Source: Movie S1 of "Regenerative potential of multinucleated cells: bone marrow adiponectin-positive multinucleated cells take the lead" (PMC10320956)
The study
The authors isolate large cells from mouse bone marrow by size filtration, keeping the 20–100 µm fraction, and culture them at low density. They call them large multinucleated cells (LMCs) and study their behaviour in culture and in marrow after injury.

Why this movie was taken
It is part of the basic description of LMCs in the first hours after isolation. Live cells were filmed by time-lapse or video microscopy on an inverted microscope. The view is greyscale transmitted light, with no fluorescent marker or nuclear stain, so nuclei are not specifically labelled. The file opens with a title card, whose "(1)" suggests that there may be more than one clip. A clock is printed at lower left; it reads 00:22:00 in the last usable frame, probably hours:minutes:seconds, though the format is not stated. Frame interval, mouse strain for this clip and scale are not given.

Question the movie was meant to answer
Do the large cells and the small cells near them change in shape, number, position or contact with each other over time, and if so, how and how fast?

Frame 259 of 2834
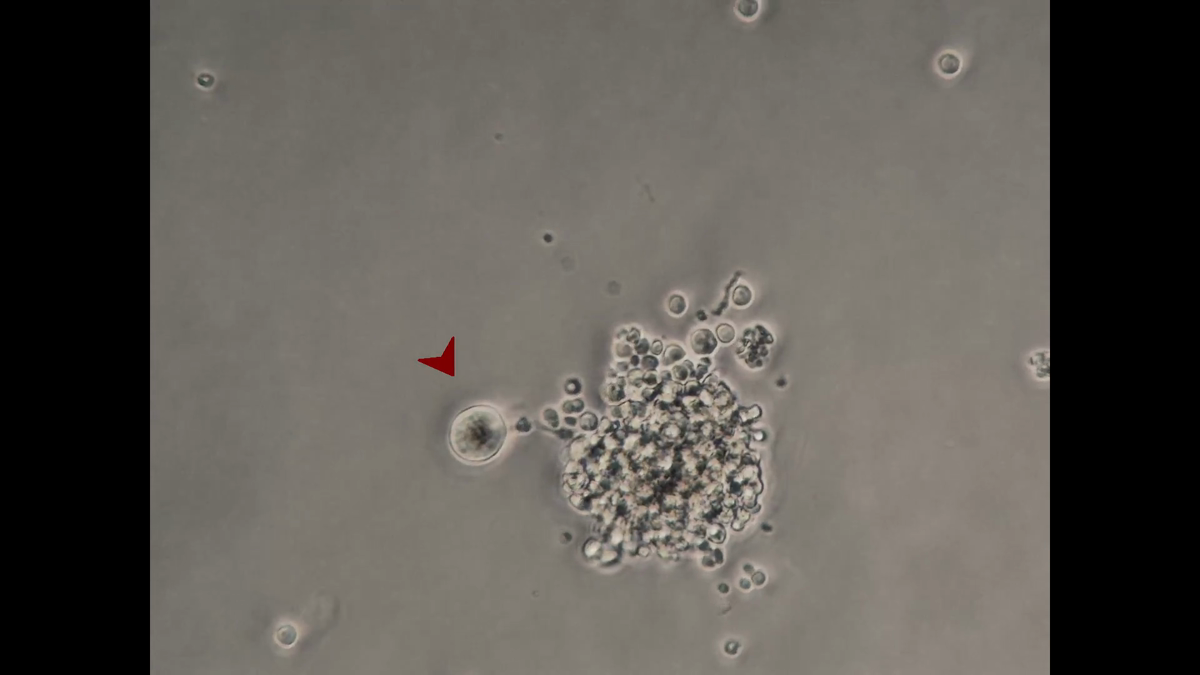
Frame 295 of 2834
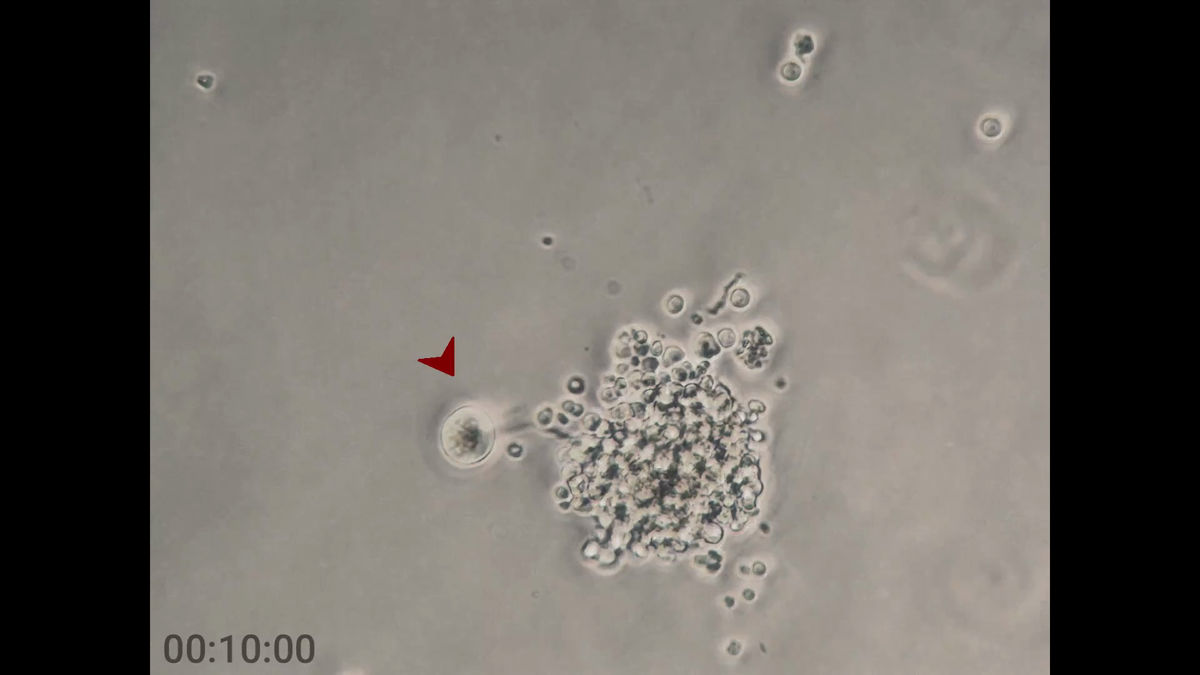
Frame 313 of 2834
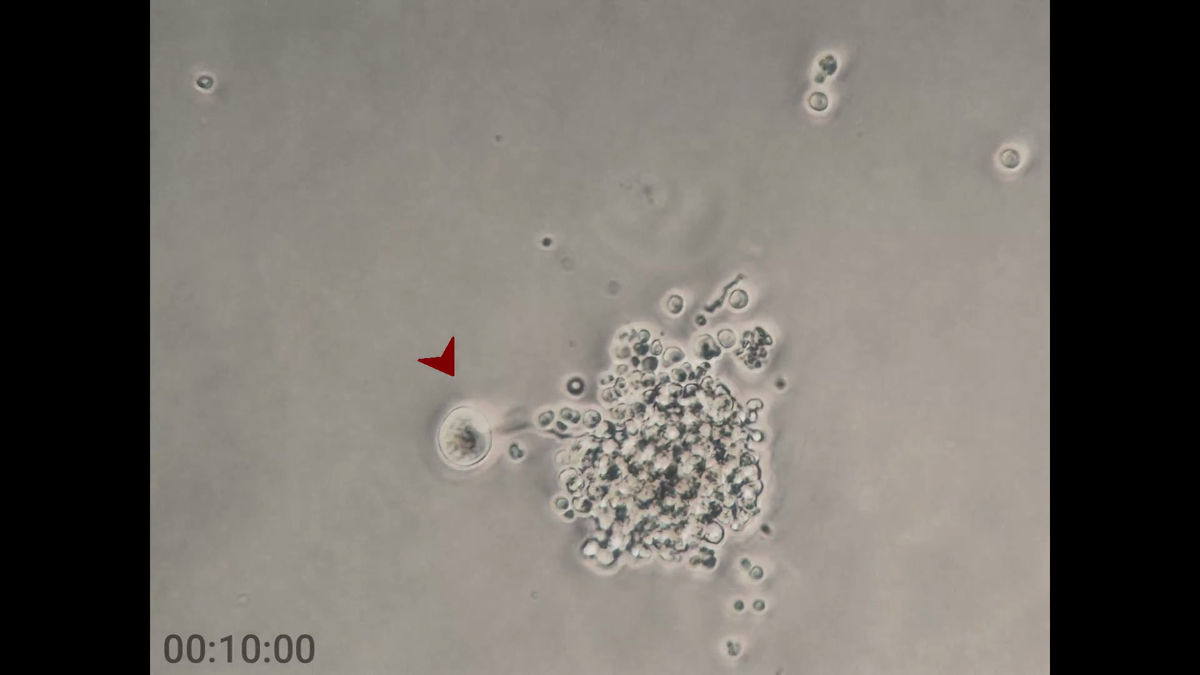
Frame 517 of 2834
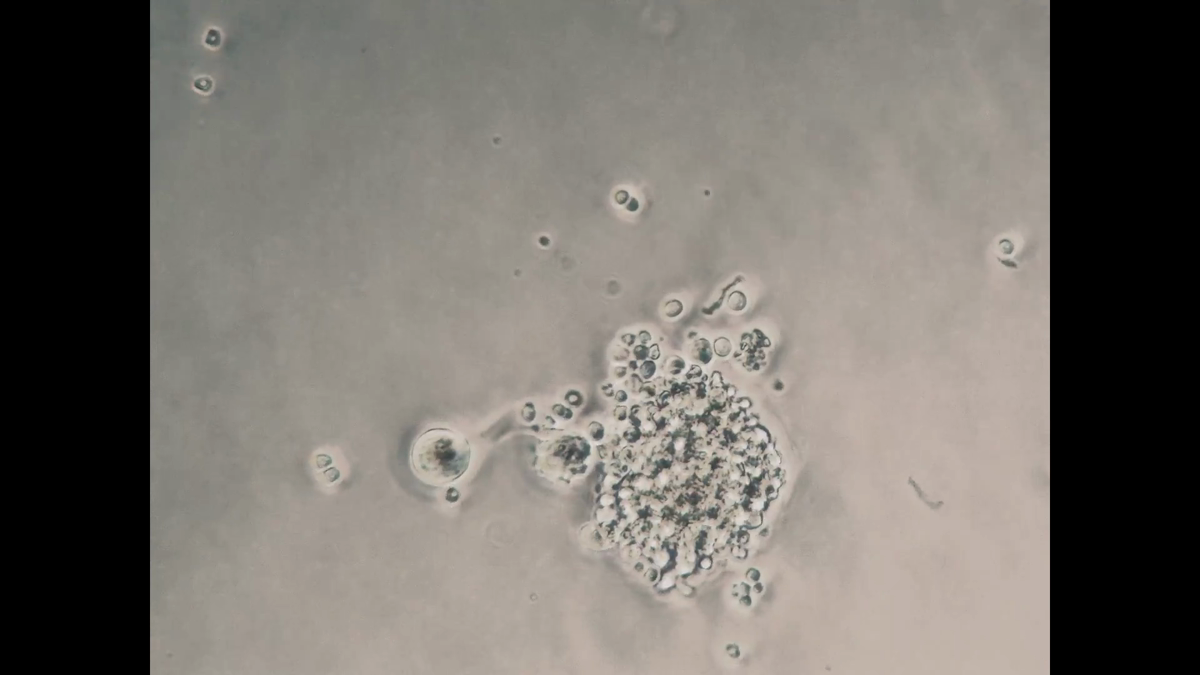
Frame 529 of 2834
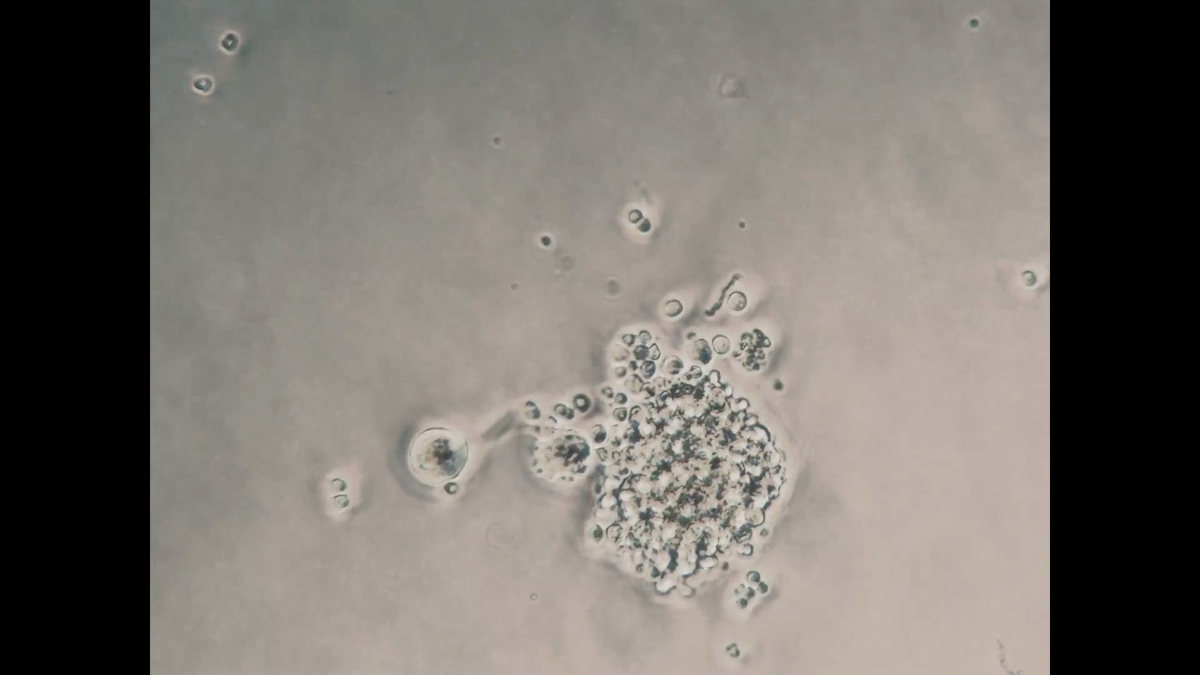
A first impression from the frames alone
Two large cells joined by a strand part and then touch again, compatible with reversible fission of a giant cell. Seen: a thin link runs from the first large cell toward the mass at the start. Once the second large cell is uncovered, the strand spans the two. It parts by about the 45-minute reading, and the cells touch again after 90 minutes. Both are large, with similar granular centres. Established knowledge: osteoclasts in culture can split through a thin link and later rejoin. Inference: the pair could be products of a split begun before filming, which differs from a large cell budding off a small one. Adhesion of two unrelated cells by sticky matrix or DNA fits as well, and no neck was seen closing.

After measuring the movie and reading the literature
Strand-linked marrow cells part, then merely touch
In the one film available, a large marrow cell leaves a strand lying still beside a second large cell and later bumps against that cell without visibly merging, so the film does not show one giant cell splitting and rejoining.

The deciding tests cannot be run: the film starts after the link exists and carries no nuclear, membrane or lineage label. There is one pair in one clip. Within that limit, the events are partly as described, and reversible fission is not supported.

Cell 1 is complete and round in the first frame, with a strand leading toward a mass of small cells. It moves 118 px left by frame 1091 with little change in radius (27-29 px in 12 of 13 fits, 25 px in one). Cell 2 is uncovered at about frames 416-456. The strand then runs along its upper edge toward the small cells, and looks continuous with it only later, as cell 2 spreads. Joined cytoplasm is not shown. The halo hides the strand's near end, so parting could not be timed by measurement.

The most useful comparison is the free end. In clip 1 it stays in place in 238 of 238 kept frames from 841 to 2026, with period medians of x=439-447 and y=444-453; a dust mark shows that about 6 of those 9 px in y are image drift. In clip 2 the free end shortens from x=467 to 454 over 40 frames, then swings and is gone by frame 2461. I infer that the strand in clip 1 is fixed to the dish: a process of cell 2, or matrix or DNA. Two points weaken this. The tip shifts about 4-5 px after frame 1970, as cell 2 moves, and a fission tube that had stuck to the dish would look the same.

The later contact is real. A gap remains at frame 1961, outlines meet at about 1976-1986, and a boundary is visible to frame 2026. Fusion is seen in 0 of 1 contacts; what follows the clip is unknown. A cut at 1101-1106 separates parting from contact and hides an unknown time.

The source paper calls this movie budding, though no cell is seen to emerge in clip 1. It uses clip 2 for Fig. 1C, and claims division (Fig. 5C, Fig. S3) and fusion (Fig. 1F) separately. DAPI-positive strands in Fig. 1D would also fit extracellular DNA (inference).

Parting through thin tubes, with return and fusion, is already published for osteoclasts, within hours and in vivo. Nothing stronger remains as new here. Separate cells leaving a fixed strand is my choice at about 0.65, fission begun before filming about 0.15, and budding about 0.12.

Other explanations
A. Late stage of a fission begun before filming. For: similar size (about 60 and 50 px, read), granular centres, a parting link; osteoclasts do this by long thin tubes. Against: no shared envelope or closing neck, no visible cargo in the strand, fixed tip, no fusion by the end (1 of 1). About 0.15.
B. Budding of cell 1 from the mass, as the title says. For: strand points to the mass at the start. Against: cell 1 is already complete and round in the first frame; no emergence seen. About 0.12.
C. Other origins, or a fusion starting at 1976-2026 that would finish after the clip. For: close apposition. Against: boundary visible to the end. About 0.08.
D. Artefact. Halo hides the near end and a cut is present, but departure and contact both lie in continuous stretches, so it does not explain the events.

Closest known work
Nearest: PMC3349023, opened by passages, Osteoclast Fusion and Fission 2012. Same: large bodies joined by a thin link that part and return. Differs: one osteoclast followed from before the split, nuclei in each part, tubes up to 150 µm not firmly attached to the dish, and fusion after return. Left as new here: only that unidentified marrow cells part and touch, without fusion.
PMC3397214, opened: fission in a few hours or less, so speed does not exclude it.
PMC7938889, opened by passages: osteomorphs, labelled fission and re-fusion in vivo with total volume preserved; no such labels here.
PMC10320956, opened: the source, claims division and fusion of LMCs separately.
PMC8429379, search abstract only: tunnelling nanotubes in myeloid fusion.

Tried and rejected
Withdrawn from my first report: that a still cell showed no stage shift. That patch in a check lay in the black side bar (the picture starts at x=150). The dust ring in a check replaces it and does show drift of up to 6 px. The other two drift windows of a check were nearly blank and are not used. Hough tracking failed. Template tracking sat about 15 px off the cell. Automatic label detection found nothing. The gap measure was blind in the halo. Earlier tip readings used a search limit of 430 and were redone. The clip 2 part of a check was in the wrong window, found nothing, and was redone. Searches on marrow clusters and membrane remnants gave nothing close.

